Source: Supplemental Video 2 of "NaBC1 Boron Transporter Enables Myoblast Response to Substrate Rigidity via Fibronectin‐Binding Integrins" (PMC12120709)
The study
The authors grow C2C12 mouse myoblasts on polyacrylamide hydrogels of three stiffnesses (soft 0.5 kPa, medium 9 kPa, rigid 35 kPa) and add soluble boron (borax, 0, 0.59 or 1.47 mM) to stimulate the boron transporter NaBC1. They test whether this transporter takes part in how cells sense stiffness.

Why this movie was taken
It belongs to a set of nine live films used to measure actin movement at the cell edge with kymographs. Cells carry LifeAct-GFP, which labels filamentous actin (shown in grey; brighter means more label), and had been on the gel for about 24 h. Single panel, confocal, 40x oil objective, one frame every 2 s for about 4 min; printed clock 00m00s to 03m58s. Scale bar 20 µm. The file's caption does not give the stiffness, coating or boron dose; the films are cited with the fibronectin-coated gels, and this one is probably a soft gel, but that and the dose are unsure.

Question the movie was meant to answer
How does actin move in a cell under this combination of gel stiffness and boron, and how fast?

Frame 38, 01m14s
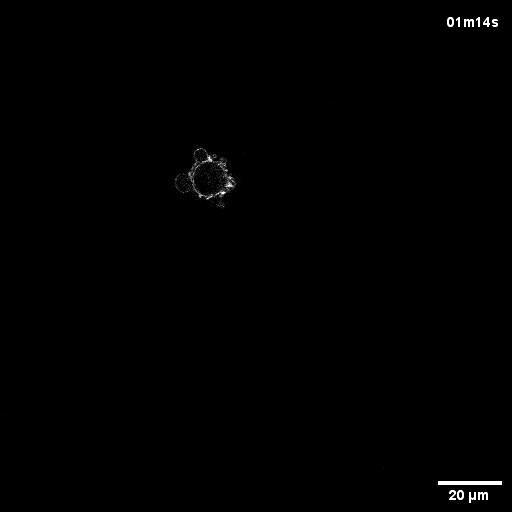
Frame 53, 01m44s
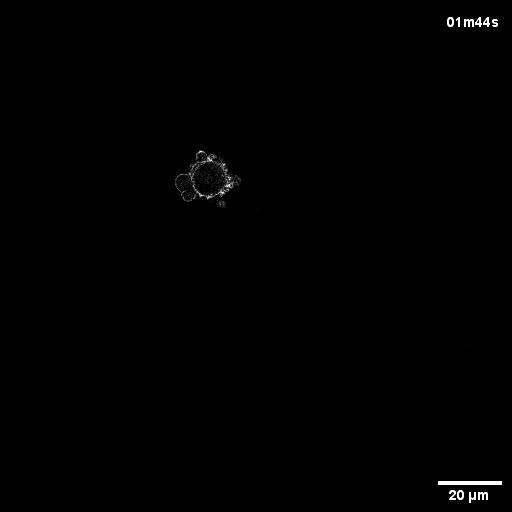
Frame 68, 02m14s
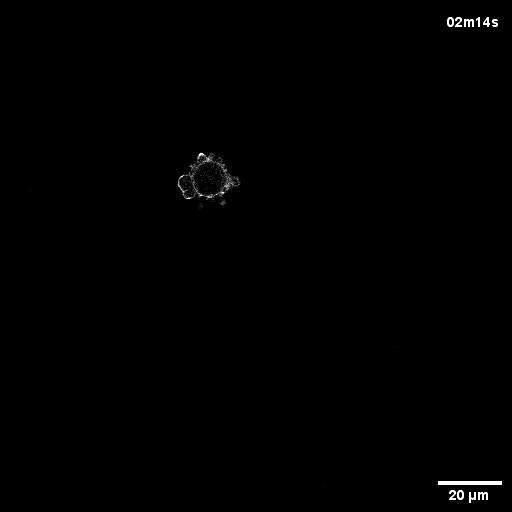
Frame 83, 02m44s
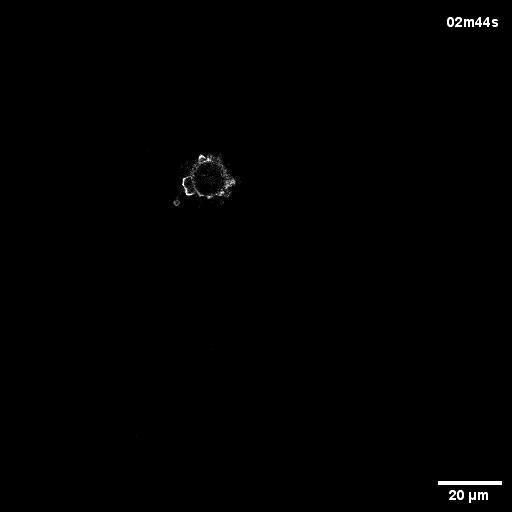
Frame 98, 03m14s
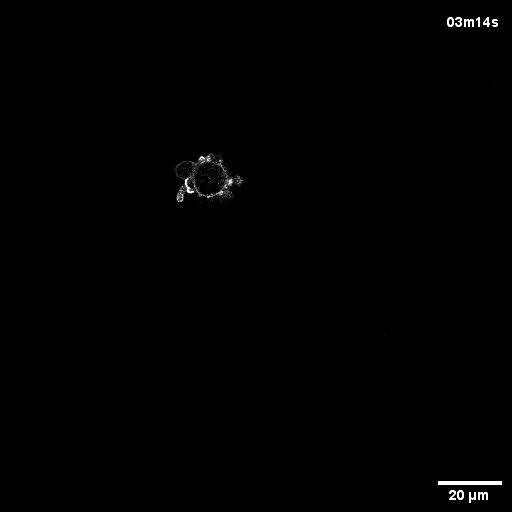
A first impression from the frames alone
The old cortex stays as a continuous actin line under inflated blebs for about 100 s. Seen: when the second bleb has its rim (74 s), and through the life of the pair to about 176 s, LifeAct still marks an almost unbroken line between bleb lumen and cell body. The fourth bleb (220-238 s) shows the same. Established: cortical actin usually turns over within tens of seconds, and in some migrating cells the old cortex under a bleb is dismantled. Inference: actin here is probably still being nucleated and maintained after the membrane has left it, forming a porous internal wall. That wall could slow cytoplasm exchange and help blebs behave independently. It challenges the idea that the cortex needs membrane contact to persist.

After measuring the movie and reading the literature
Actin layer persists beneath a cell's surface bubbles
In one rounded mouse muscle precursor cell, the actin line on the cell body stayed unbroken under all five membrane bubbles measured, and under the two paired ones it did not fade faster than ordinary edge actin over roughly 65 to 100 seconds; the film cannot show whether that line had lost its membrane or was being rebuilt.

The deciding tests are missing: this film has no membrane marker, no z-stack, no photobleaching and no drug. So it can show that an actin line persists under blebs, not that the membrane has left it or that it is being rebuilt.

When a cell blebs, membrane lifts from the actin cortex and inflates. In Dictyostelium the abandoned cortex becomes a scar and vanishes. Here, in one rounded C2C12 myoblast, the cell-body line stayed continuous under 5 of 5 blebs, with null positions at 0-5%.

Brightness was followed against unblebbed arcs. Under the paired blebs, 2 of 2, it did not fade faster: A stayed at 0.82-0.93 of control from 66 to 170 s, B at 0.92-1.03 from 82 to 146 s. Control arcs disagree by up to about 16%, so smaller changes are not resolved. Bleb C did not stay level: its base rose from 0.75 to 1.02 as its rim brightened. D and E were followed for only 56 and 28 s.

What the line is remains open. If the bleb had its own back wall close against the ring, the base should brighten with the rim; if further off, it should look double. Adding a false wall to a control arc confirmed both, but found a blind spot at 0.5-0.6 µm, where the line is merely about 1.0-1.2 µm wide, as A's is. Geometry also warns against the simple view: A's in-plane mouth is about half its diameter, and the fitted circles of C, E and early D stop short of the ring. Some of the line is therefore probably ordinary membrane-lined cortex overhung by a bleb. For A and B I favour old cortex across the mouth plus overhung cortex, at 55%; for the others I do not decide.

The reader's mechanism, nucleation without membrane forming a porous wall that isolates blebs, is untested. Stable filaments, sideways supply or LifeAct stabilisation fit equally. No exchange was measured.

The source paper uses these films for retrograde flow; the text passages, legends and five figures viewed contain no bleb-base result. The nearest paper opened reports remnant cortical actin, with gaps, at blebs of DLD1 cells, and actin mesh as a barrier to return of a protein complex from blebs is proposed elsewhere. What is left as new is a time course with a within-cell control, in two blebs of one cell. Four other films gave no usable test.

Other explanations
1. Bleb on a small or out-of-plane neck, base line wholly membrane-lined cortex plus possible bleb back wall. For: near-full circles of C, E, early D; small chord of A; C's base brightening; blind spot at 0.5-0.6 µm. Against for A/B: no brightening or general doubling, and A's fitted circle crosses 1-2 px inside the ring. 35% for A/B, more likely than not for C and early D.
2. Actin actively nucleated without membrane contact (the reader's). For: steady base/control in 2 of 2 paired blebs. Against: nothing measured separates it from stable filaments, sideways supply or LifeAct stabilisation. 10%, nested in the best explanation.
3. Blur, compression or out-of-focus cortex. Against: null positions 0-5%. 5%.
4. Ring is a perinuclear shell, not cortex. Against: it is the cell edge on control arcs, where signal outside falls to about 5. 3%.

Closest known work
Nearest: PMC7817837 (opened by keyword), blebbing DLD1 cells: ER enters expanding blebs through gaps in actin filaments that are remnants of the actin cortex. Same: remnant cortical actin at the base. Differs: expansion phase, other cell; no base time course in the passages read. Left as new: a C2C12 case, with base/control tracked about 65-100 s in 2 blebs of one cell.
PMC6375592 (opened by keyword), Dictyostelium: old cortex becomes an actin scar and vanishes. Opposite fate, with membrane position marked.
PMC4632591 (opened by keyword): retraction model drawing old cortex under the bleb plus new cortex under the membrane.
PMC13083957 (opened by keyword): actin meshwork hinders return of CaMKII from blebs; the barrier idea is already proposed.
PMC4110400 (opened by keyword): HeLa bleb cortex normalised to body cortex; base not described in the passage read.
PMC12699424 (abstract only): old cortex completely degraded.
Two Charras papers sought by recalled ids are not in the collection; not used.

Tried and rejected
Wrong crop and failed script, both redone. Single-wall test for A: kept only with its limit, since injection shows it blind at 0.5-0.6 µm. It is also not specific: double lines occur on arcs with no large bleb (D's arc at frames 35-50, 87%; A's arc before blebbing, 28%). Bleb D's split or flat-topped axial profile looked like a back wall, but its arc was wide and double before D formed, so it counts neither way. Late A/B rise rejected as bleb overlap. Turnover from spot persistence not attempted: A's arc is about 9 px. Control fell about 22%/100 s; cause (bleaching or focus) not known.

